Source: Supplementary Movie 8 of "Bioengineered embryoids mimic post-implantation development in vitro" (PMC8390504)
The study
The authors grow mouse embryonic stem cells (ESCs) and trophoblast stem cells (TSCs) as separate aggregates in hydrogel microwells, join one of each at 72-75 h in a low-attachment well, and follow the joined structure ("EpiTS embryoid") in serum-free medium. They test what tissue architecture and signalling pathways do in it.

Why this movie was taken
It is one of a set comparing untreated embryoids with ones given a pathway inhibitor. This one received the WNT inhibitor Dkk1 (200 ng/ml) from 96 to 120 h. The ESC aggregate was made with Matrigel so that it was epithelialized; seeding was about 100 ESCs and 100 TSCs per microwell. Grey is brightfield; red is the T/Bra:mCherry reporter (Brachyury expression) in ESC-derived cells; green is GFP in the TSCs. Single panel, one frame every 2 h; the printed clock (hours of culture) runs from 98 to 186 h, although the supplement says until 168 h. The first frame has a black border around a smaller image field. Scale bar 200 µm.

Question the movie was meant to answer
In an embryoid exposed to Dkk1, is T/Bra expressed, when and where, and what happens to the size and shape of the structure?

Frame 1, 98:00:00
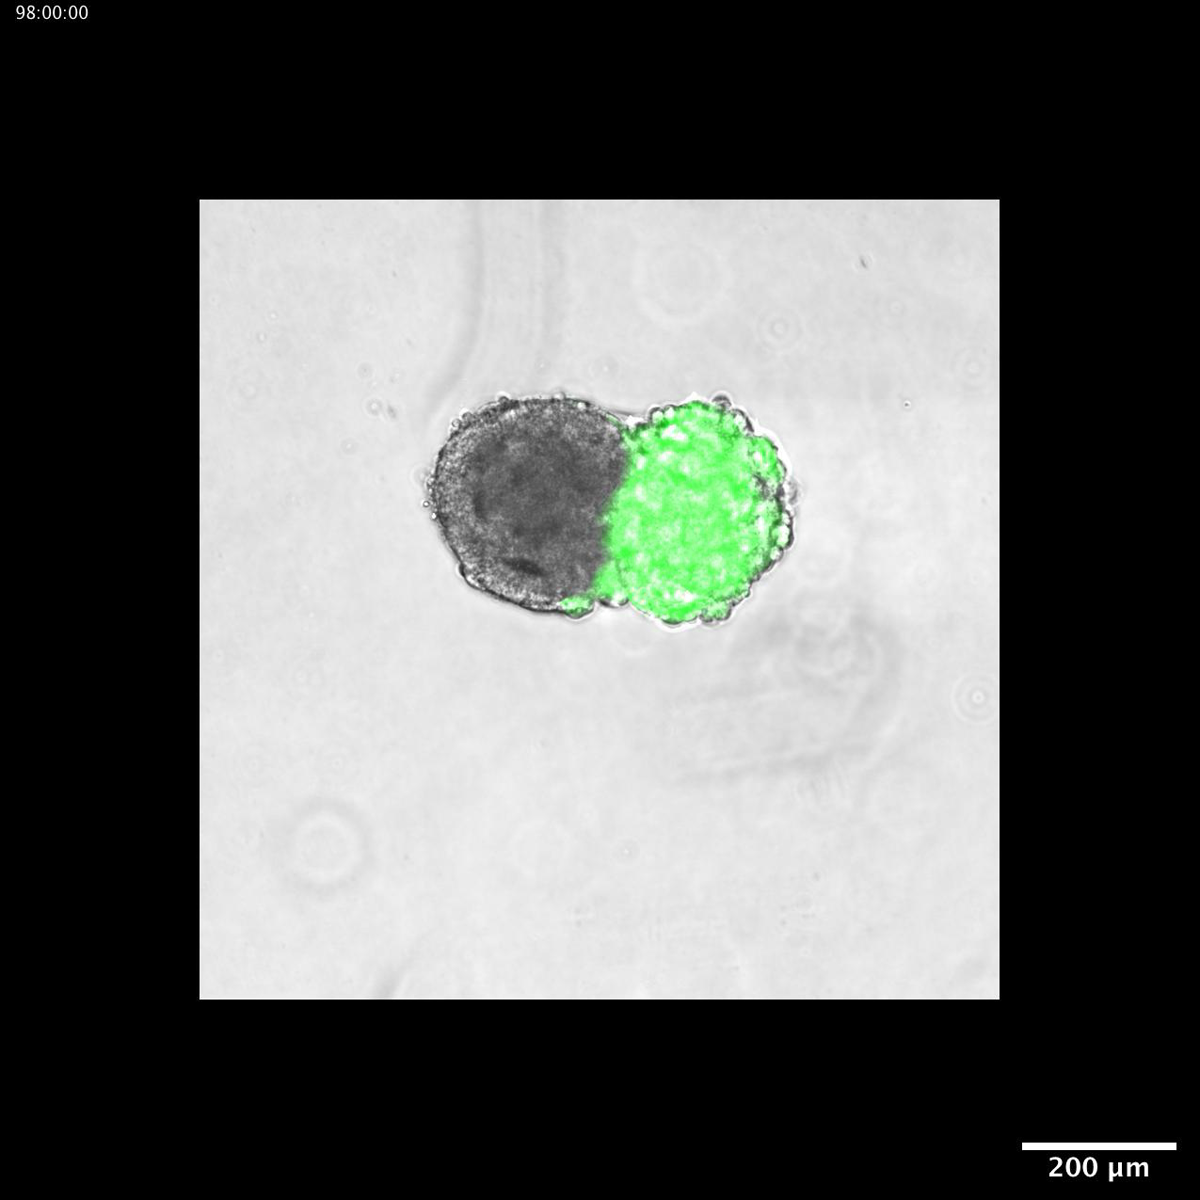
Two aggregates that stand in for neighbouring embryonic tissues are now joined as one embryoid: ESCs model the epiblast, and GFP-expressing TSCs model the extraembryonic ectoderm. In the mouse embryo, extraembryonic ectoderm supplies BMP4, which can induce Wnt3 in the epiblast (PMC10233716). WNT/β-catenin signalling, together with Nodal, then switches on Brachyury at the posterior side, where the primitive streak forms and the axis later extends. Dkk1 binds the LRP5/6 co-receptors and stops cells responding to WNT without removing the ligand (PMC2882367), so adding it from 96 to 120 h asks whether T/Bra needs WNT reception then. The treatment rests on the label alone, however: the files supplied as the LeftyA and Noggin movies show this same embryoid, frame for frame, to 168 h.

Two hours into the treatment window, the ESC part has no detectable T/Bra:mCherry, so streak-like fate has not begun. It is too early to credit an inhibitor for that. The ESCs form a compact ovoid with a smooth, sharp edge, as expected of a Matrigel-induced epithelium; a small dark slit near one flank may be a lumen, but brightfield cannot settle it. The TSCs are similar in bulk but knobbly, with rounded cells at their surface. The two lineages meet at a broad, fairly sharp boundary, and a few TSCs lie along the ESC flank beside the junction.

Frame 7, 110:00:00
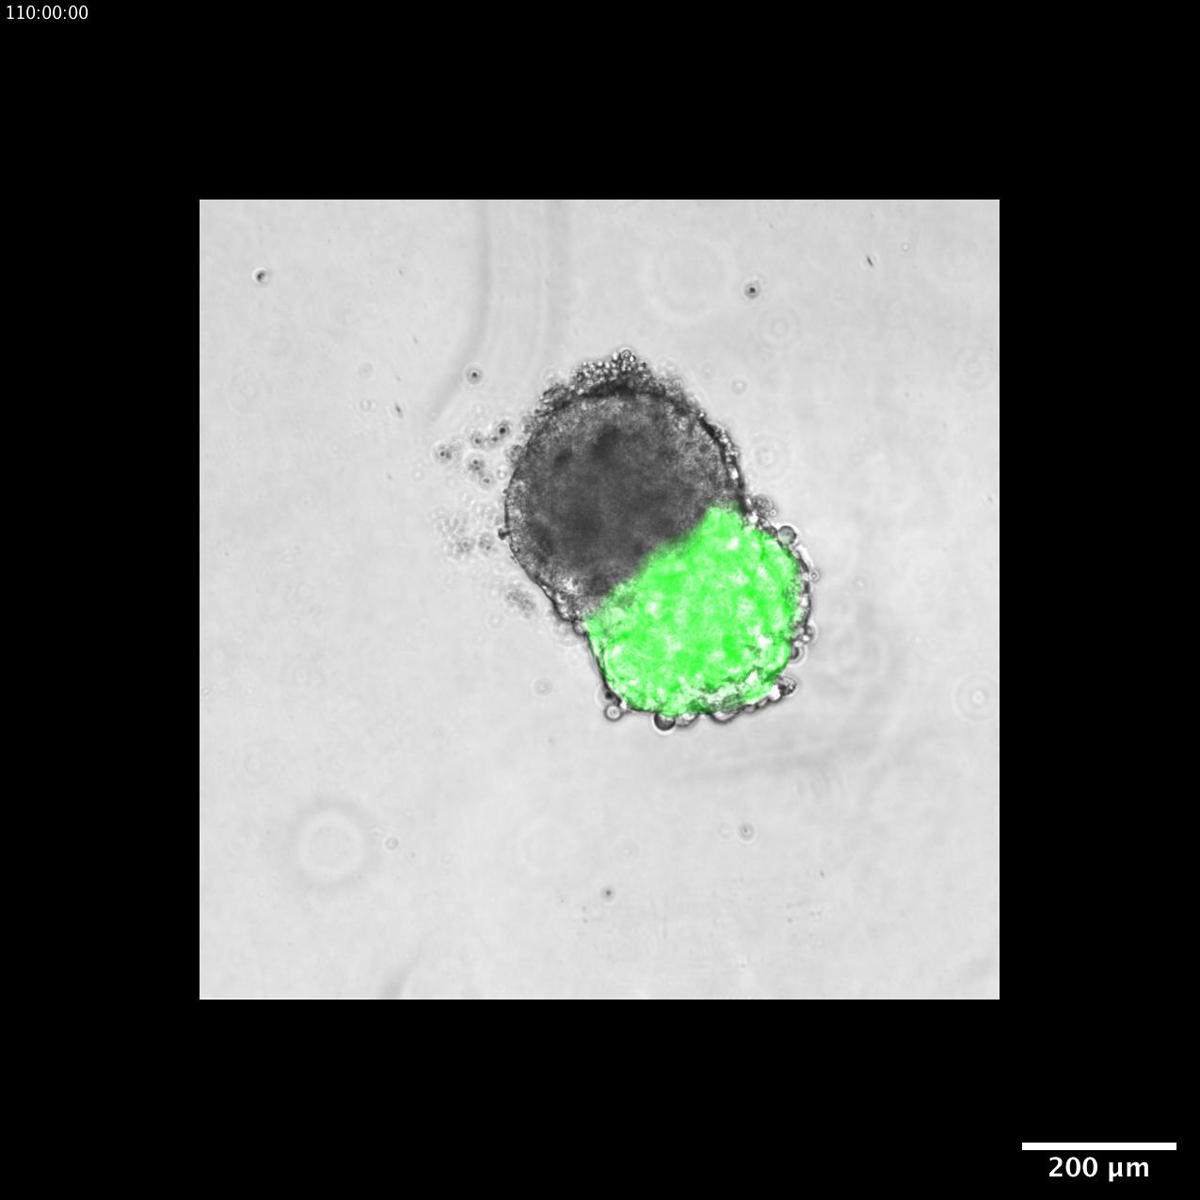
The ESC compartment has still not started Brachyury expression: 14 h into the treatment window no T/Bra:mCherry is detectable, even beside the TSCs where inductive signals should be strongest. The silence is no sign of blocked WNT reception, because an untreated epithelialized embryoid (Supplementary Movie 7) is equally negative at this age; both are simply before induction, or before matured mCherry can report it.

The tissue is alive but losing cells. From about 102-104 h, small rounded cells and debris collect outside the ESC epithelium, building a loose cap at the pole away from the TSCs, while the smooth edge beneath stays intact. Probably dying or poorly integrated cells are being expelled; the untreated embryoid also gathers cells outside its ESC edge, so this need not be an inhibitor effect. The ESC part becomes rounder, about a tenth wider across the joint axis and no longer along it, so it grows without elongating.

The lineage boundary stays sharp, so the two populations are not visibly mixing. The free-floating embryoid has turned, so the slit and the flanking TSCs, both lost from view by 110 h, may simply have rolled out of focus.

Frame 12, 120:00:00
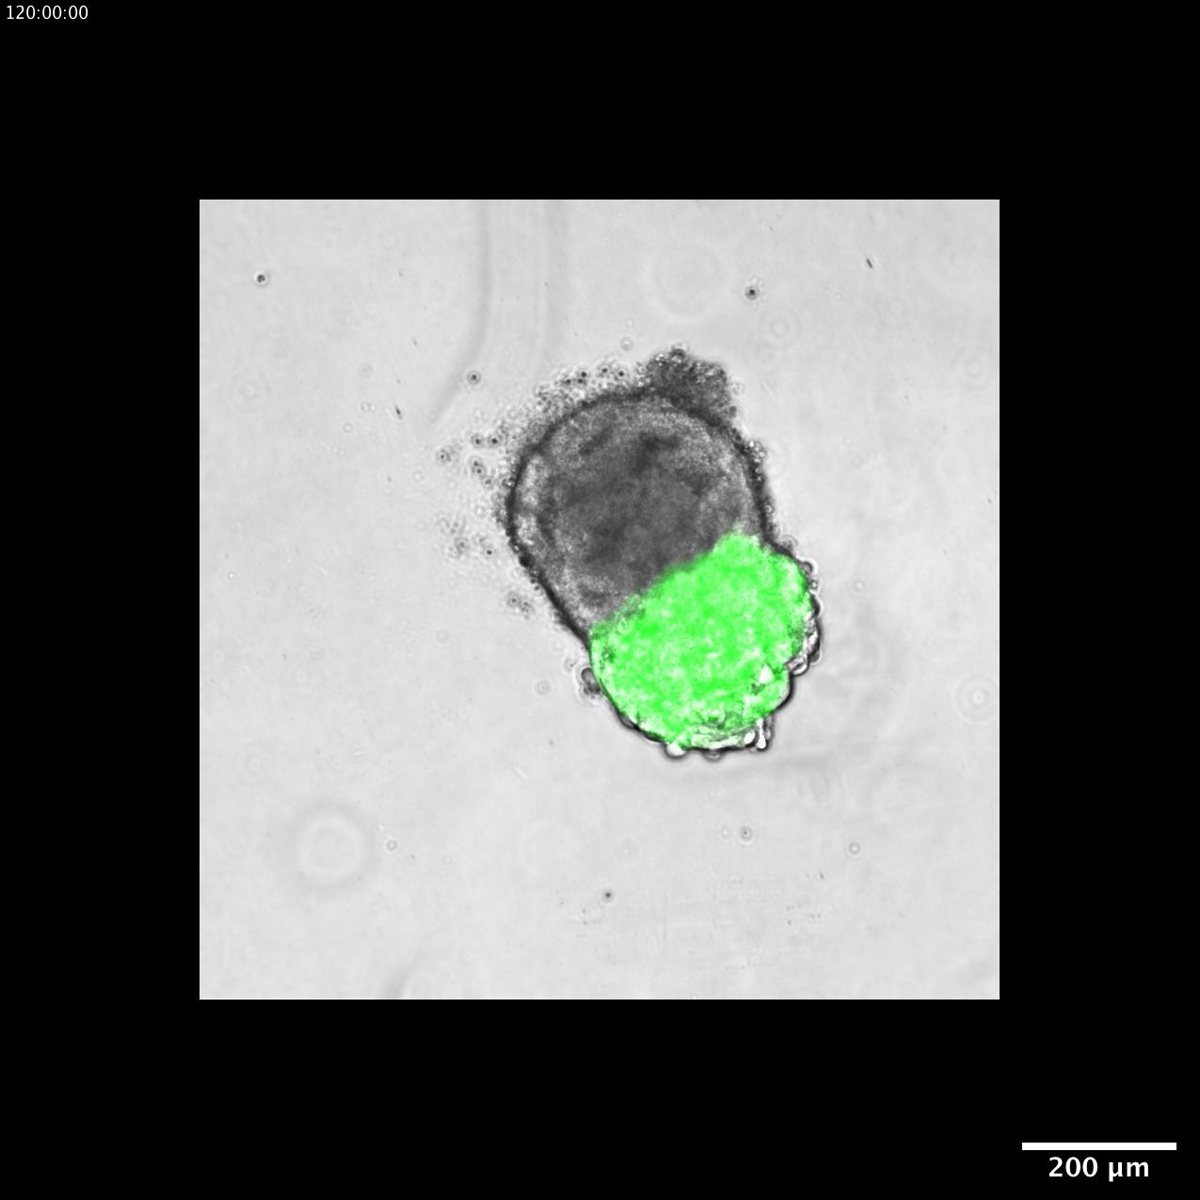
The ESC compartment reaches the end of the treatment window without detectable Brachyury expression: no T/Bra:mCherry appears, even along the TSC border. The untreated embryoid of Supplementary Movie 7 is also negative through 120 h, so this silence does not show that WNT reception was blocked; normal induction had not become visible either. If an inhibitor was present, its removal now should restore signalling, and later expression would show that the cells had stayed competent.

Growth continues without this fate change. The ESC part widens by roughly a tenth and stays rounded, with no elongating pole. A paler outer band now stands out from a darker core, perhaps a thickening epithelium around denser cells or a lumen with debris; brightfield cannot decide.

The lineages adhere more snugly: the notch on one flank flattens into a nearly continuous contour while their boundary stays sharp, and the TSC surface loses some rounded cells. Shed cells gather into a dense clump outside the intact ESC edge, so cell loss continues alongside growth.

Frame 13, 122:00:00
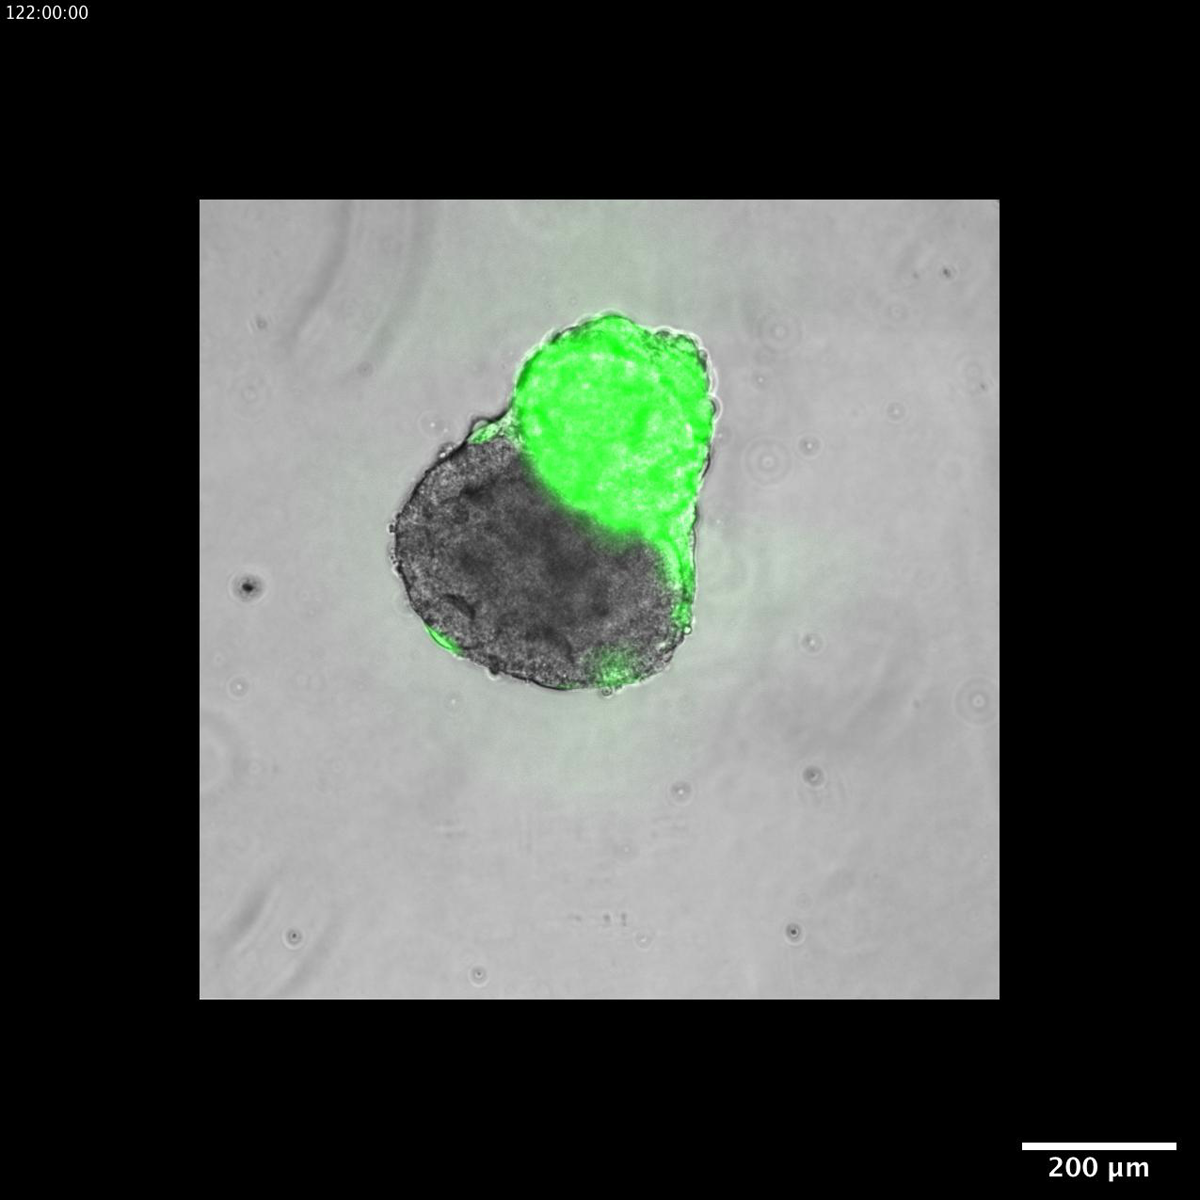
The embryoid has probably just been through the medium change that ends Dkk1 treatment: within 2 h the shed cells and dense clump are gone, the structure has turned and the background differs. The loss of debris therefore looks like washing, not clearance or reduced cell death. The ESCs still show no detectable T/Bra:mCherry, as expected so soon, since WNT reception, transcription and mCherry maturation must come first.

TSCs now appear beyond the main border: a tapering tongue hugs one ESC flank, a small wedge fills the opposite notch, and isolated patches lie on the far ESC surface. They probably spread over the epithelium earlier; 2 h is short for such dispersal, and rotation plus a stronger GFP display could reveal them. This corrects the earlier picture of fully separate lineages, although the main interface remains sharp. The ESC part looks broader and the notch has returned, but the new viewing angle could explain both, so neither shows growth or loosening.

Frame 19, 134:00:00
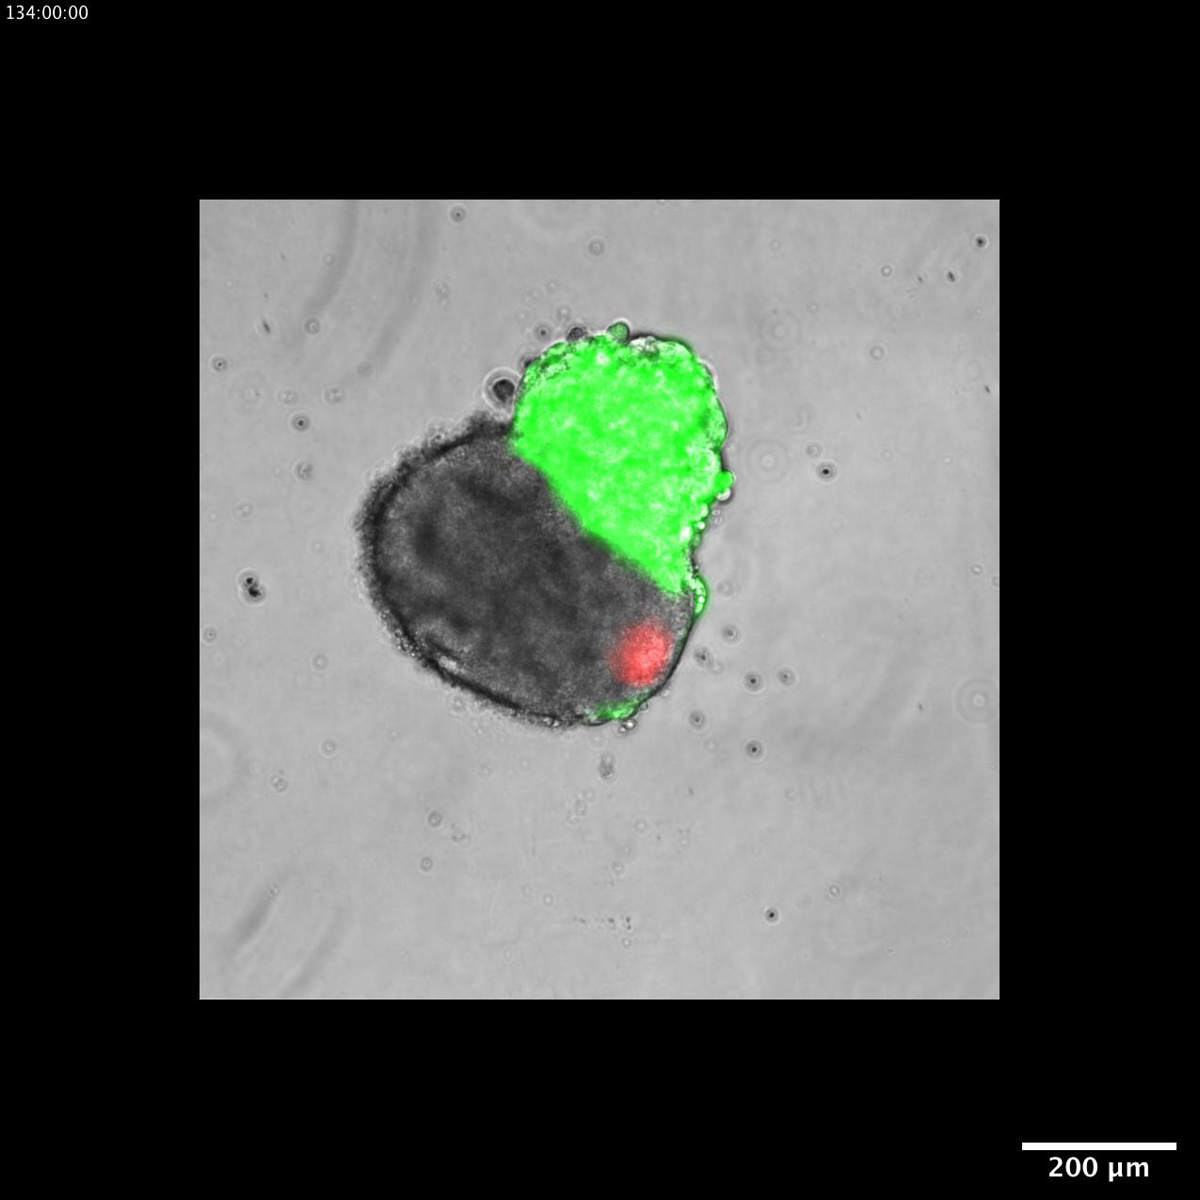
The ESCs now switch on Brachyury in a single focal domain, so at least some are competent after the treatment window. T/Bra:mCherry is first detectable at 130 h, about 10 h after the nominal end of treatment, then brightens and widens to roughly 90 by 70 µm by 134 h. Transcription probably began earlier, given mCherry maturation. Untreated embryoids show signal somewhat sooner: a faint deep patch from about 124 h in Supplementary Movie 7, and expression already at 123 h in Supplementary Movie 5. A delay of several hours is therefore possible here, and recovering WNT reception could explain it, but single embryoids with unmatched displays cannot prove it. In gastruloids, Dkk1 given before WNT activation does delay T/Bra without abolishing it (PMC5702072). Spread could mean neighbours being recruited or reporter building up in weakly expressing cells.

The domain lies toward one end of the lineage border, set back about 40 µm from it, between the TSC tongue and the distal TSC patch. Local TSC signals may bias this site, yet most of the border stays negative, so contact alone is insufficient. Streak-like symmetry breaking has thus begun.

The tongue shortens into a small bulge, while the ESC part lengthens by roughly 15% without a distinct outgrowth. Shed cells again fringe its surface, so cell loss continues after washing.

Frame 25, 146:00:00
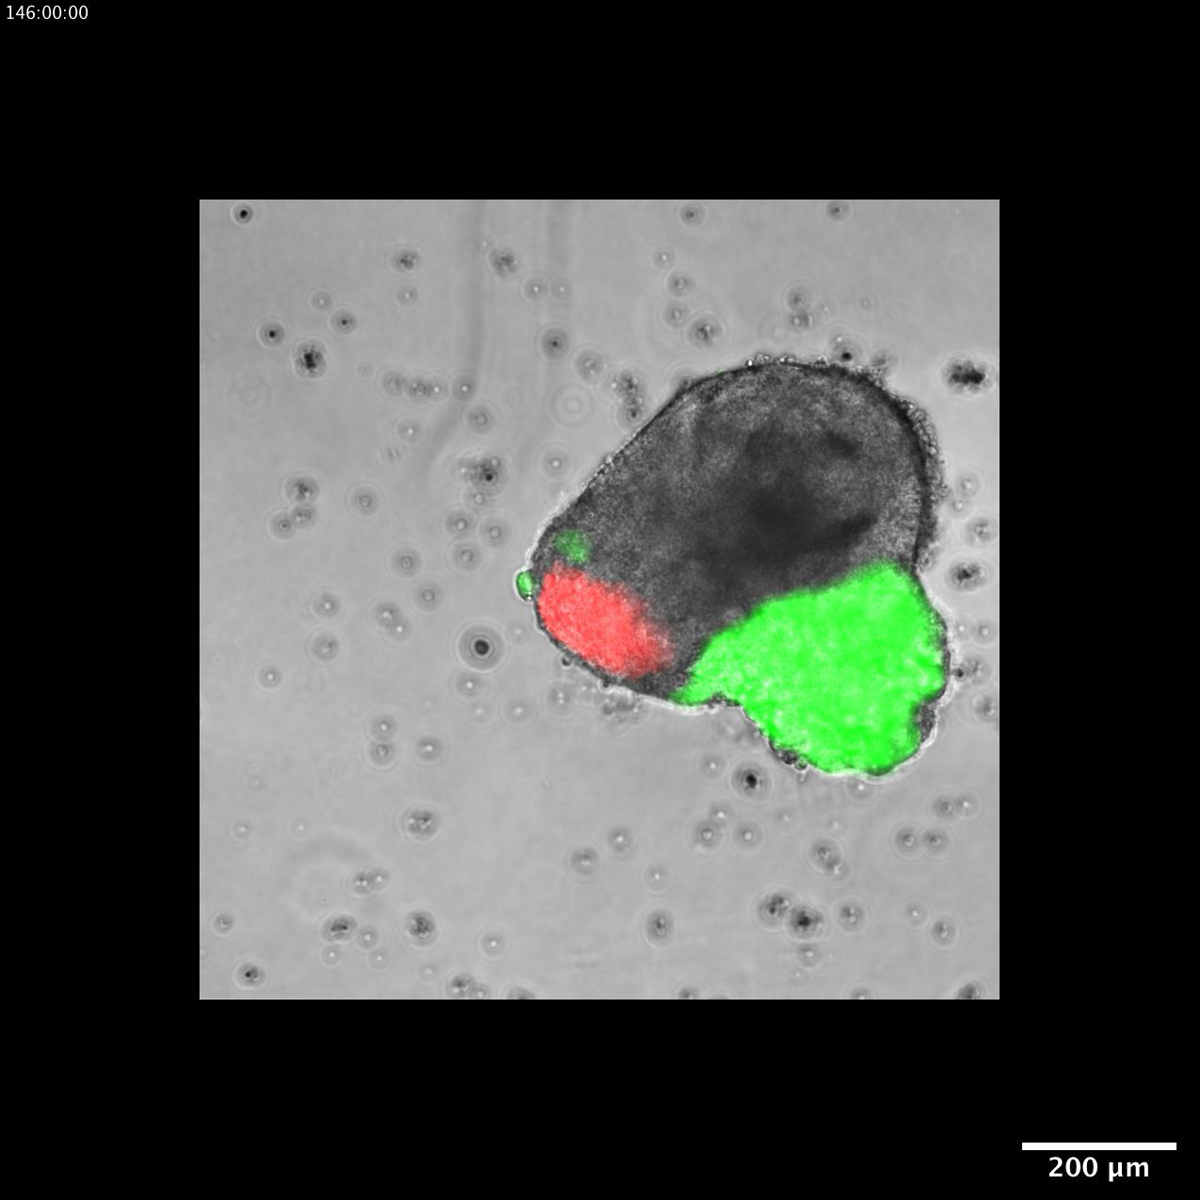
The ESCs consolidate Brachyury expression into one pole, and the compartment begins to elongate along that axis. T/Bra:mCherry brightens and its domain lengthens steadily from about 90 to 150 µm by 142 h, reaching the outer edge. It measures roughly 190 µm after the embryoid turns at 144 h, so part of that last step may be a better view. T-positive cells may be dividing, or WNT/Brachyury feedback may be recruiting neighbours; both would enlarge the domain. No new foci appear, so polarity holds.

The ESC part is now about a fifth longer and tapers toward the T/Bra pole, as in early axial extension in gastruloids, though there is no narrow outgrowth yet. Most of the TSC border remains T/Bra-negative, and small TSC patches persist beside the pole.

Shed cells collect around this pole at 140-142 h, then disappear abruptly at 144 h, probably with another medium change. The TSC mass shows no clear growth.

